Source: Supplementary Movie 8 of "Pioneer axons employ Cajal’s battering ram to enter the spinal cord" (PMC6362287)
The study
The authors film the first (pioneer) axons of dorsal root ganglion (DRG) neurons in living, anaesthetised zebrafish as they grow dorsally to the dorsal root entry zone (DREZ), the border between the periphery and the spinal cord, and test what actin and the radial glial boundary do there.

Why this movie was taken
It combines a drug with a laser lesion. The Tg(sox10:lifeact-gfp); Tg(gfap:nsfb-mcherry) animal was treated with SU6656, a Src family kinase inhibitor, from 36 h post fertilization (hpf), and the radial glia at the DREZ were lesioned with a pulsed laser (about 10-12 µm) at 48 hpf. Left: Lifeact-GFP (F-actin in sox10-expressing cells, including the DRG); the red circle follows the pioneer axon. Middle: mCherry in radial glia of the spinal cord. Right: merge, Lifeact-GFP green, mCherry red. Excerpt from a 24 h confocal time-lapse (48-72 hpf), one frame every 5 min; printed clock 0 to 595 min. The frames shown have no lesion mark or scale bar.

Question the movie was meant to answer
With the drug present and the DREZ lesioned, where does the pioneer axon go, and does the Lifeact-GFP signal at its tip change on the way?

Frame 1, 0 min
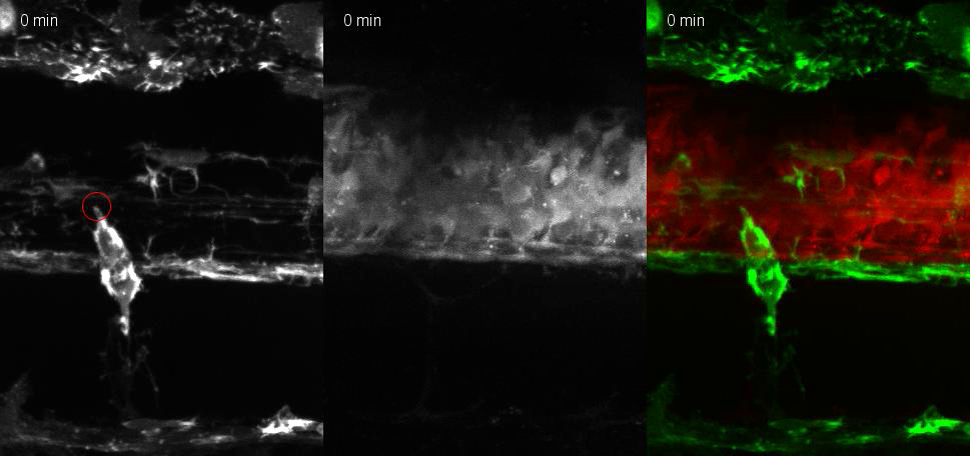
The pioneer axon of this dorsal root ganglion (DRG) has begun to grow dorsally but is still short. The ganglion lies alongside the spinal cord, and Lifeact-GFP traces the cortical actin of its elongated cells, which taper into a thin process ending in the circled tip. The tip carries only modest signal, with no bright actin focus. It overlaps the radial glial mCherry, but in this lateral view the axon could lie over the cord's surface, so overlap does not show entry.

Radial glial endfeet help form the cord's outer boundary, and a pioneer axon must cross it at the DREZ to bring sensory input to central circuits. Work on this system indicates that pioneers normally concentrate actin at the tip in invadopodia-like structures, which depend on Src signalling. SU6656 should impair that machinery, while the lesion weakens the barrier; together they ask whether an axon short of invasive actin can enter once glial resistance is reduced.

Radial glial signal is dimmer above this DRG than farther along the cord, but uneven expression or depth could explain that as well as injury. Other sox10-expressing cells also contain Lifeact-GFP, including branched cells within the cord's outline, probably oligodendrocyte-lineage cells or neurons, so nearby actin need not belong to the axon.

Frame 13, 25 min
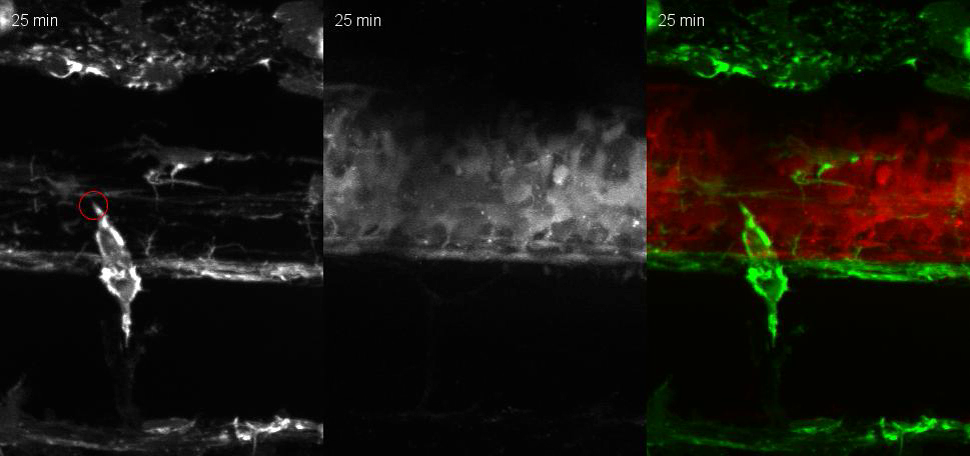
The pioneer axon has essentially stalled: over 25 min its tip stays at the same level above the DRG, reshaping slightly into a sharper point without clear net growth. Lifeact-GFP at the tip nearly doubles, unevenly, but stays spread along the thin process and does not gather into a compact focus, while the strongest F-actin stays along the ganglion cell cortex. Some actin is therefore still being recruited to the tip with the drug present. A pause this short is not evidence of failed entry, because growth cones often pause while probing, and SU6656 may be limiting assembly of an invasive structure.

The drug has not frozen actin generally. The branched sox10-expressing cell within the cord's outline loses its looped processes over the first 15 min, then extends a long, thin process along the cord, and its F-actin redistributes. This rapid remodelling resembles the exploratory behaviour of oligodendrocyte-lineage cells. Radial glial mCherry remains patchy, with no new gap opening near the axon, so the state of the barrier there is still unresolved.

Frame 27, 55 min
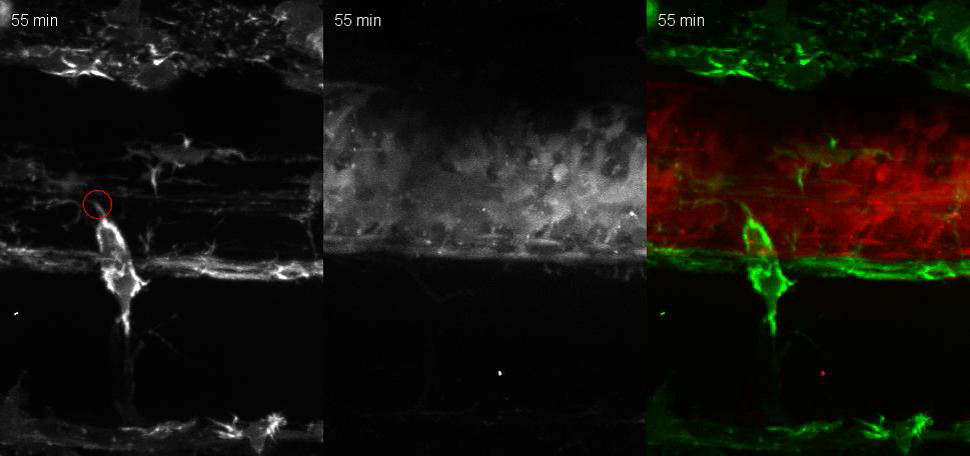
The pioneer axon is still stalled: by 55 min its tip has held the same level above the DRG for nearly an hour, neither advancing nor clearly retracting. Lifeact-GFP in the distal process reaches its highest level so far at 35–50 min, about twice that at the start, but as a slender, evenly bright process rather than a rounded focus. It then looks thinner and fainter at 55 min, though one dim frame could be a passing fluctuation or a slight change in depth. The axon thus loads some F-actin into its protrusion without assembling a stable invasive structure, as expected with Src inhibited, although this animal alone cannot show that the drug is the cause.

Actin turnover continues elsewhere. The ganglion puts out a short side protrusion around 50 min, and the branched cell in the cord withdraws its long process while keeping a ventrally directed branch and raising a small dorsal one, so its extension was exploratory rather than committed growth. The radial glia show no clear new opening near the tip, so any lesion there has not yet visibly helped the axon forward.

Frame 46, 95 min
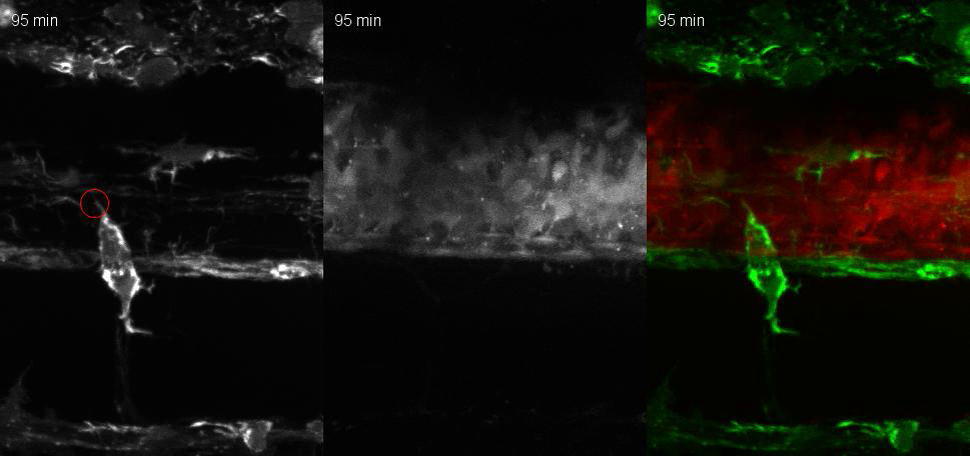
The pioneer axon remains stalled at 95 min, but its tip has weakened. It recovers from the dim frame at 55 min by 60–65 min, then from about 75 min Lifeact-GFP in the distal process falls to roughly half its 35–50 min level and stays low, while the tip holds the same level above the DRG. The axon is therefore keeping a protrusion while losing F-actin from it, rather than building an invasive structure. This is consistent with Src inhibition, though an unlesioned or misaligned entry point could also hold it back.

The same ganglion still builds actin protrusions at its ventral end. By 80 min the ventral process has put out a side branch along the body axis, which persists to 95 min. This could be the peripheral axon or an associated glial cell exploring, so the deficit at the dorsal tip is not a general loss of F-actin assembly.

The branched cell in the cord shifts its F-actin from ventral branches to a dorsal protrusion at 75–85 min, then to a lengthwise process as the dorsal one withdraws, while its body stays put. Radial glia show no new gap.

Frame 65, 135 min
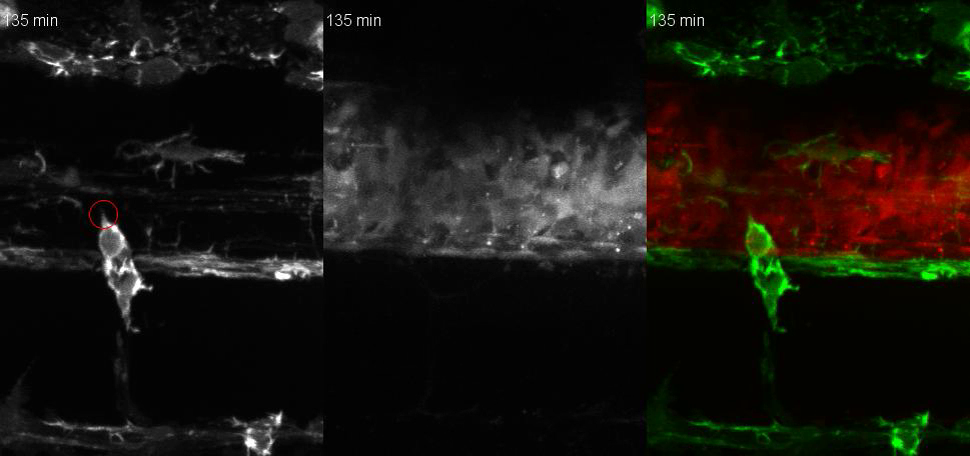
The pioneer axon has gone from stalling to retracting. Its tip holds level until about 110 min, then the thin process shortens ventrally to a small stub by 135 min, without a bright Lifeact-GFP focus first. The ganglion's lateral spike stays in place, so tissue drift does not explain this. The axon probably failed to stabilise its protrusion by adhesion or invasion, as expected with Src inhibited, but retraction and regrowth are also normal in pathfinding, and the faintest distal part could be undetected.

The dorsal ganglion cell shortens and rounds as the axon withdraws, with F-actin outlining its cortex. Cortical contraction may be pulling in the protrusion, though rounding before division is possible if this is not the neuron itself. The ventral side branch also shrinks, so it was transient.

The branched cell in the cord moves its F-actin from one end through its ventral branches to the other end, then spreads fine processes all round. Actin dynamics therefore persist under the drug. The radial glia show no new gap.

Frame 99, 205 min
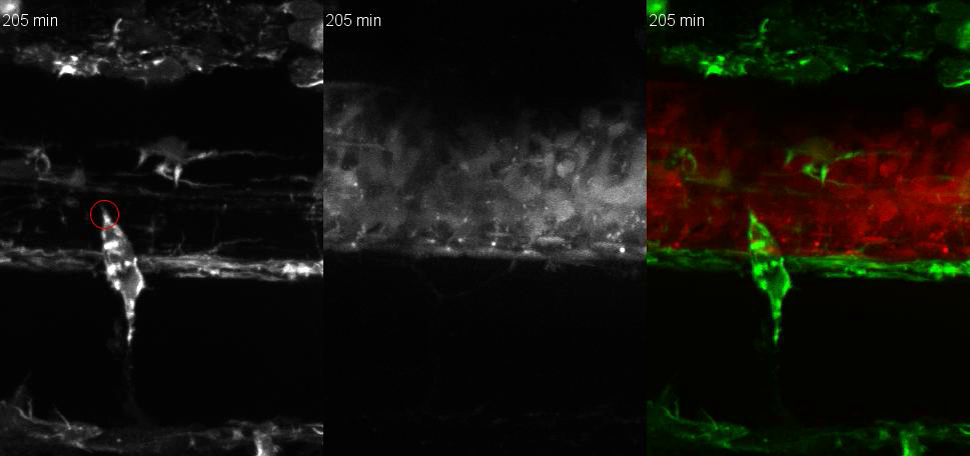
The pioneer axon stays a short stub through 190 min and at best begins to regrow by 205 min, when the dorsal end of the ganglion tapers to a sharper, slightly brighter point. This falls within the tip's earlier flicker, and there is still no lasting Lifeact-GFP focus or clear advance.

The larger change is in the dorsal ganglion cell, which stays round with a cortical F-actin ring until about 170 min, then loses that outline by 180 min as bright actin bands form across it and persist. This makes division more plausible, the bands being a cleavage furrow or new cell contacts, though without a chromatin marker a shape change is also possible. If so, the rounding need not have caused the axon's retraction. The ventral process meanwhile lengthens and thins, so protrusion continues at that pole.

The branched cell in the cord caps its F-actin at one end, retracts most processes by 170 min, then sends out a ventral branch by 190 min that shortens by 205. Radial glia show no new gap.

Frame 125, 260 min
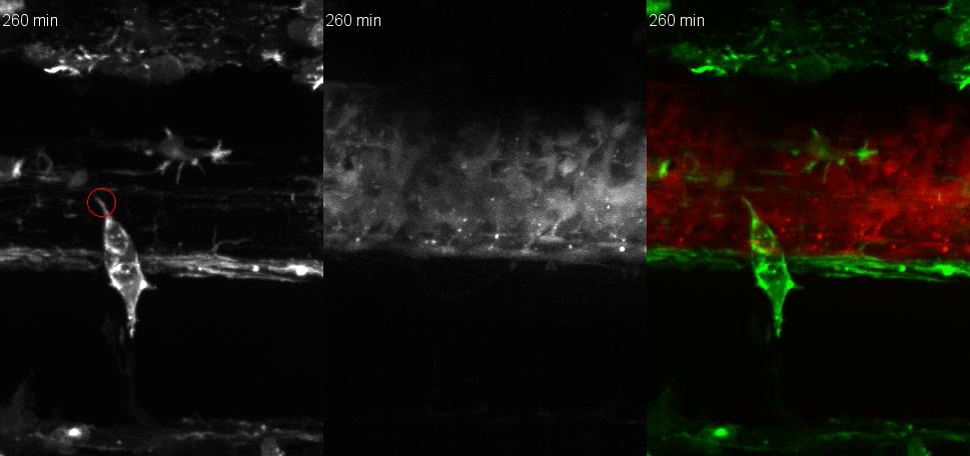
The pioneer axon is regrowing, which settles the doubtful regrowth at 205 min. From its stub it puts out a thin process by 220 min, which wavers in length until 250 min and reaches furthest dorsally at 260 min, leaning slightly along the body axis. The withdrawal was therefore reversible, and the axon can still polymerise actin and protrude under SU6656. Its tip brightens briefly at 230 min, then thins again, so no lasting invasive focus forms. The net gain is small, and overlap with the radial glia still does not show entry; they show no clear new gap.

Within the ganglion, the bright actin bands fade from about 230 min into smoother cortical outlines around at least two rounded compartments. This suggests that the bands matured into cell contacts, compatible with a completed division but not proof of one.

The branched cell in the cord raises and withdraws a dorsal process, then by 260 min bears short ventral protrusions and an actin-rich tip at one end, still sampling without committing.

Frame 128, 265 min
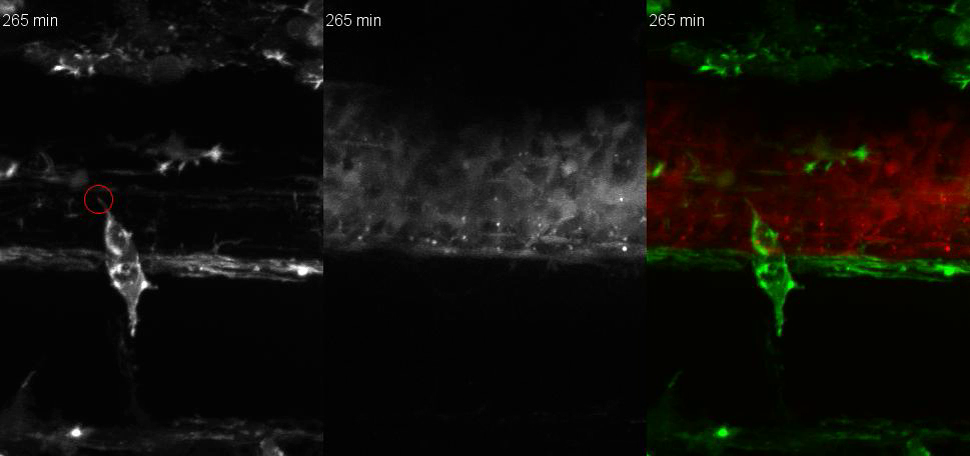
The pioneer axon keeps the process it regrew but gains no clear length over these 5 min. Its tip stays at about the same level above the DRG, still leaning along the body axis. The distal part looks thinner and fainter in Lifeact-GFP, but the ganglion, the ventral tract and the radial glial mCherry all dim by about a fifth in this same frame, so the fainter tip cannot be read as a loss of F-actin from the axon. It is holding a slender protrusion with no sign of a bright invasive focus. The ganglion's rounded compartments keep their cortical outlines, so the contacts proposed earlier persist.

The branched cell in the cord remodels faster: it loses its small dorsal process, shortens its ventral ones into stubs with F-actin at their ends, and draws the spiky actin at its far end into a compact cap. Fast actin turnover thus continues in the treated animal, though this cell may depend less on Src. The radial glia show no new gap near the axon.

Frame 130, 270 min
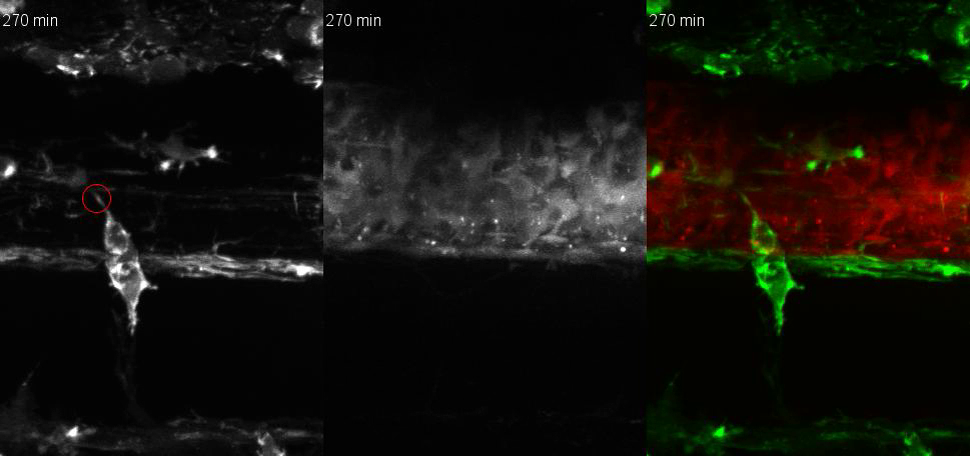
The pioneer axon resumes a small advance. Compared with the equally bright frame at 260 min, its thin process reaches slightly further dorsally and along the body axis, while the ganglion's lateral spike and ventral tip stay in place, so this is not drift. The process also looks thicker than at 265 min, but the whole image regains its brightness in this frame, so that change need not be new F-actin. F-actin is spread along the process instead of gathered into a bright focus at the tip, which suggests ordinary protrusion more than invasive assembly. One 5 min step cannot show that it will last, and overlap with the radial glia still does not show entry. They show no clear new gap near the tip.

The branched cell in the cord keeps bright F-actin in a ventral stub and the cap at its far end, but sends out fine branches from the opposite end and a short dorsal spike. It thus re-extends where it had just pulled back, still exploring.

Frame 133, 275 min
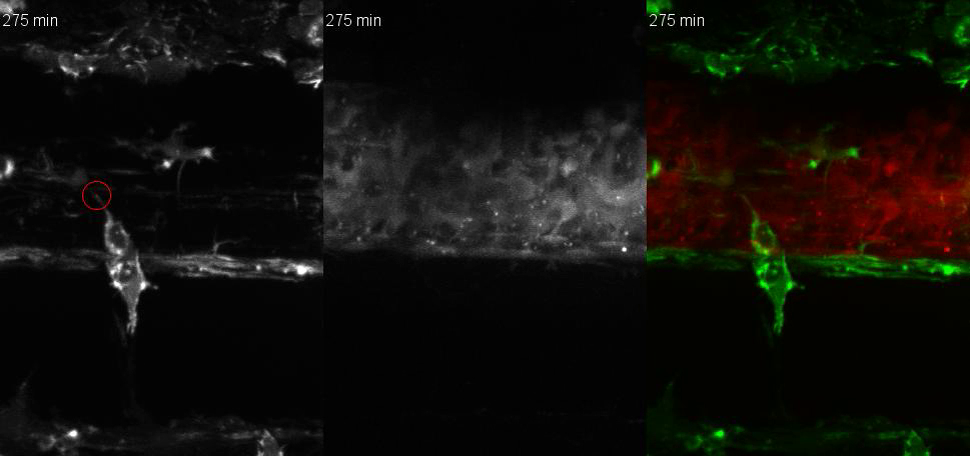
The pioneer axon holds the ground it gained at 270 min but does not clearly extend it. Its process still leans along the body axis and ends at about the same level. It again looks thinner and fainter in Lifeact-GFP, but the ganglion, the ventral tract and the radial glia have all dimmed by about a fifth, as at 265 min, so the frame does not show that the axon has lost F-actin. There is still no sign of F-actin accumulating at the tip. The radial glia show no clear new gap, and entry is still not shown.

Within the ganglion, the hollow, rounded outline of the middle compartment stands out more clearly. That outline has been there for at least half an hour, and the dimmer image makes its centre easier to see, so it says little about new remodelling of contacts.

The branched cell in the cord changes fastest: within 5 min it sends a long, fine process ventrally, while fine branches at one end shrink. Because this process appears despite the dimmer image, it is real growth. Rapid protrusion is thus possible in this treated animal, in a cell that need not cross the DREZ.

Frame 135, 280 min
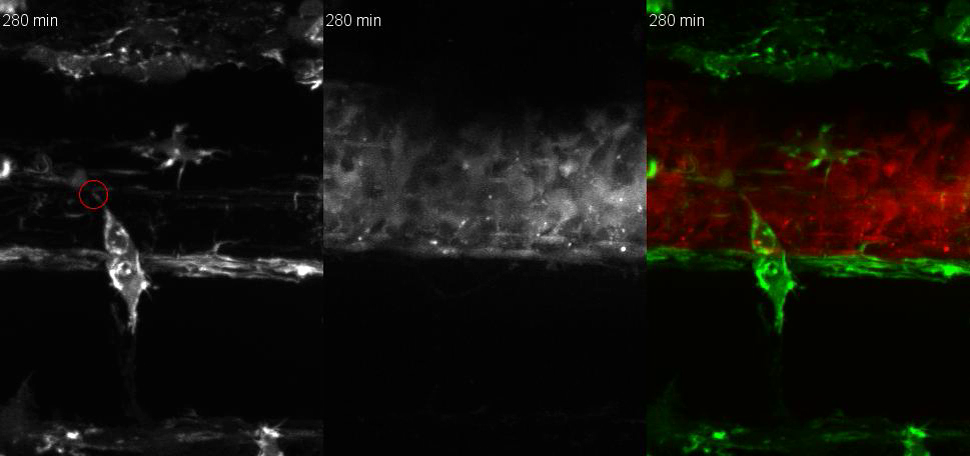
The pioneer axon still holds its regrown process without a convincing advance. Its tip ends at about the same level, leaning along the body axis, and any difference in reach is within its usual variation. The image is back to normal brightness, yet the distal part remains thin with about half the Lifeact-GFP it had at 260 and 270 min, so here the axon itself has probably lost F-actin distally, or lies slightly deeper. No invasive-type focus is forming. The radial glia show no clear new gap, and overlap with them still does not show entry.

Inside the ganglion, the dorsal cell carries small bright actin spots within its outline, as at 260 and 270 min, and the cell below shows a tight actin ring, which has been present in looser form since about 240 min. The compartments therefore persist while their actin shifts; ruffles or contacts seen face-on could explain the spots and ring.

The branched cell in the cord dismantles the actin cap at its far end and extends a fine process there. Its long ventral process shortens and F-actin brightens in the cell body, so the previous extension was again exploratory.

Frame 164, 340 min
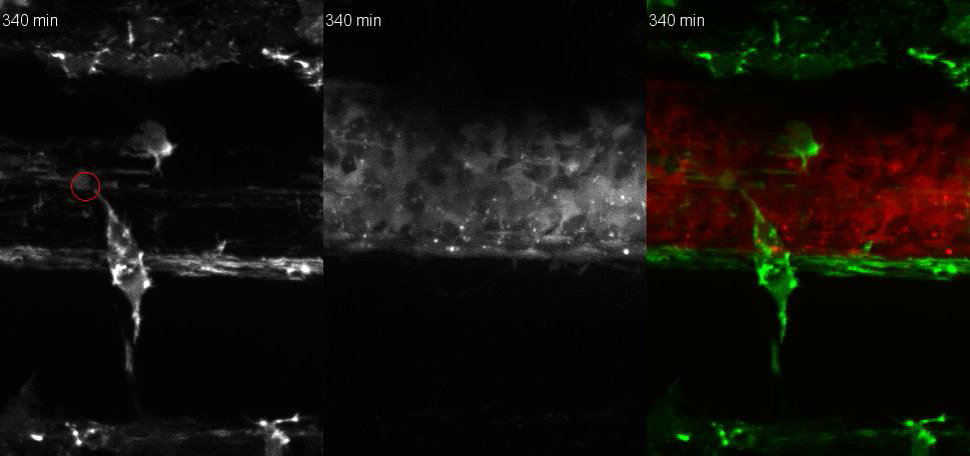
The pioneer axon makes its clearest advance quickly, then holds it. By 285 min the shaft is longer and brighter and ends just below the faint fibres that run along the cord, beside a dim, rounded profile; from then to 340 min its visible end hardly moves. The distal shaft brightens and dims, with brief rises at 285 and near 310 min and a faint end at 340 min, but no lasting focus forms. The axon is probably elongating by ordinary protrusion and then being held by adhesion; without depth information, this could be growth over the cord's surface or entry through a weakened boundary. The radial glia show no gap that tracks its path.

The ganglion's ventral side also extends: from 320 min an actin-rich segment lies below it along the faint ventral process, and it reaches further ventrally by 340 min. This may be a growth cone or a migrating glial cell.

The branched cell in the cord lengthens by 290 min, gathers F-actin at one end by 310 min, then pulls into a compact body. By 340 min it raises a broad dorsal sheet, and its body has begun to migrate along the cord toward the axon's level, so it now moves as well as explores.

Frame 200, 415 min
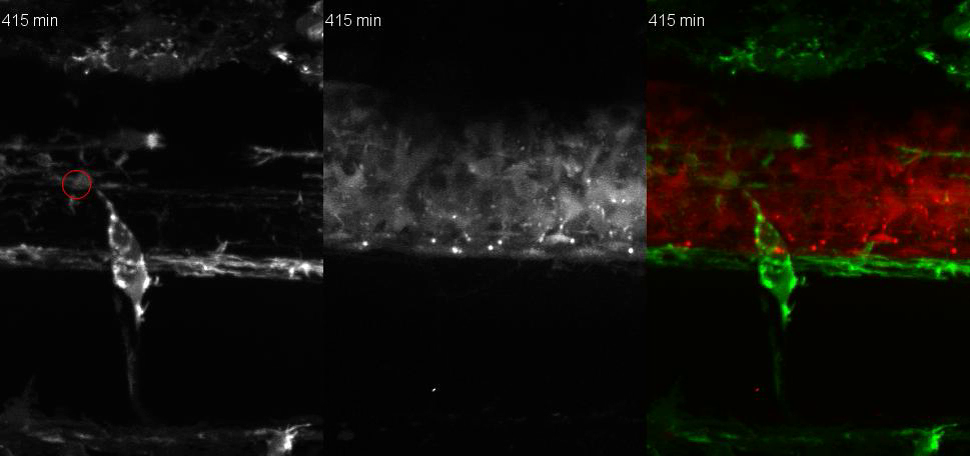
The pioneer axon consolidates its earlier advance. Its shaft ends at the level of the lengthwise fibres through 400 min, with a momentary bright spot near its end at 390 min but no lasting Lifeact-GFP focus, then thins and looks beaded at 415. The main change is at its end: a short lengthwise segment, only a faint patch at 340 min, brightens to about twice its level by 415 min, pointing along the cord away from the tracked tip. This may be a central branch beginning along the fibres, or F-actin rising in a process already there. The tracked tip moves the other way, over the dim, rounded profile, so its own gain is uncertain.

The radial glia open no gap. Instead, the dim patch around the shaft evens out with its neighbours between about 340 and 400 min, which could be glia refilling a thinned area or uneven bleaching.

Below the ganglion, the ventral actin-rich segment moves farther ventrally and fades as the thicker ventral process shortens, as a growth cone or migrating glial cell might.

The branched cell keeps migrating until it lies dorsal to the axon's end, and at 380–390 min its ventral branch forks down to the fibres beside it. In untreated fish, oligodendrocyte progenitors contact the DREZ some hours after pioneer entry (PMC9207214), so this could be such sampling. From about 350 min another sox10-expressing process extends toward the cell and forks.

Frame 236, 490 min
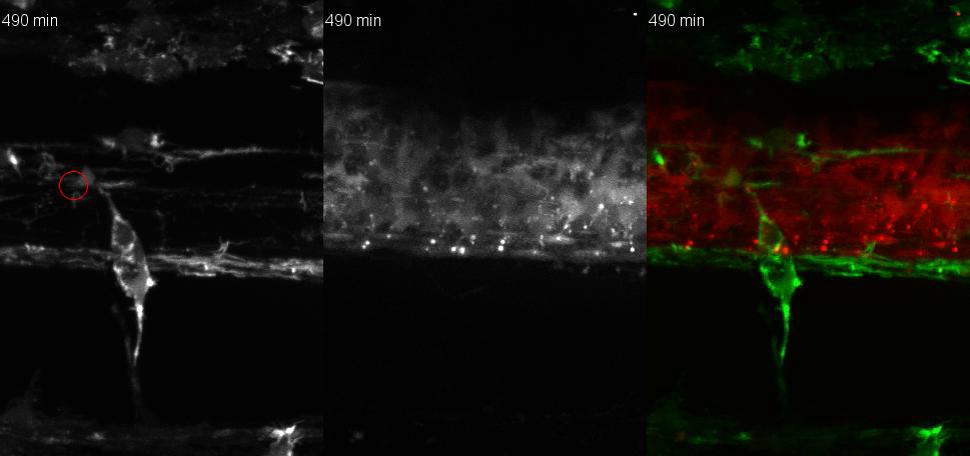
The pioneer axon's shaft does not climb further, but the lengthwise segment at its end grows brighter and longer, reaching about four times its 340 min Lifeact-GFP level at 485 min. From about 470 min the shaft's end meets it without a visible break, bending into it. In fish, an entered DRG axon normally forms branches running both ways along the cord (PMC6996490), so this is probably one central branch, while the tracked tip on the other side of the shaft would be the second. F-actin lies along the segment rather than in a compact focus at the tip. This strengthens the case for entry and turning, although a separate process touching the shaft is not excluded, and the tracked tip itself remains too faint beside the dim profile to follow. The shaft's beading at 415 min was transient, and its end fades by 490. The radial glia show no new gap.

The ganglion's ventral process lengthens at 430 min, shortens at 440, then extends to roughly double its starting length by 490 with F-actin along it, following the older, fainter process. This is probably a peripheral axon or a glial cell following one.

The branched cell loses its end cap by about 470 min, then has F-actin at both ends. The neighbour's process reaches its vicinity by then and ends in a loop at 490, probably probing contact.

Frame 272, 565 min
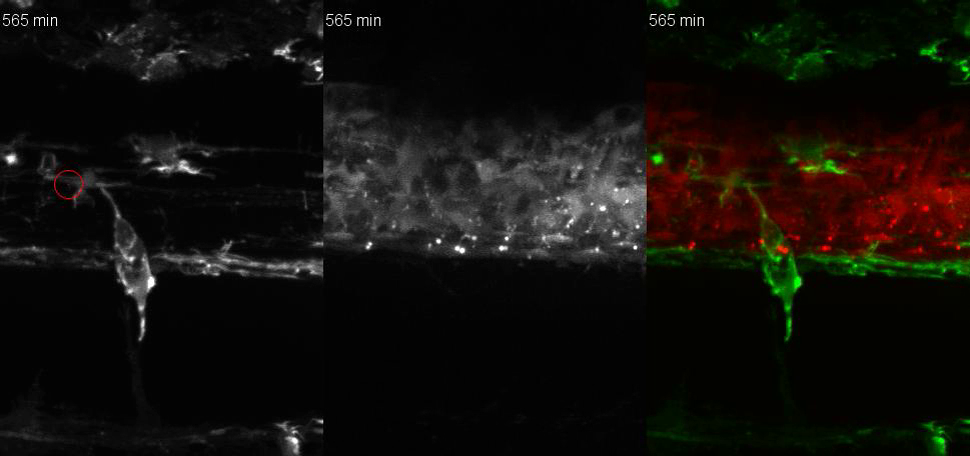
The pioneer axon's shaft persists while its lengthwise segment weakens. The segment stays attached at the level of the fibres but loses more than half its peak Lifeact-GFP by about 530 min and is fainter still at 565. The shaft thins and fades through 525 min, wavers at 550, then is a continuous, gently curved process again at 565 that meets the segment. The probable branch is therefore held rather than extended, and its F-actin rise was temporary. The tracked tip shifts only slightly along the body axis, with no focus. The radial glia show no new gap beside the axon.

The ganglion's ventral process shortens between 500 and 540 min while the older, fainter process below it remains. Its growth up to 490 min was therefore partly reversible.

The neighbour's process frays into fine branches by 525 min and has largely faded by 565, so its contact with the branched cell was not visibly stabilised. The branched cell rounds with F-actin at one end at 540–550 min, then bright F-actin appears along its ventral side. From about 555 min an mCherry-positive cell directly beneath it brightens and rounds, and the F-actin lies against that cell. The radial glial cell may be rounding to divide or may be dying, with the branched cell responding to it, but who acts first is unclear.

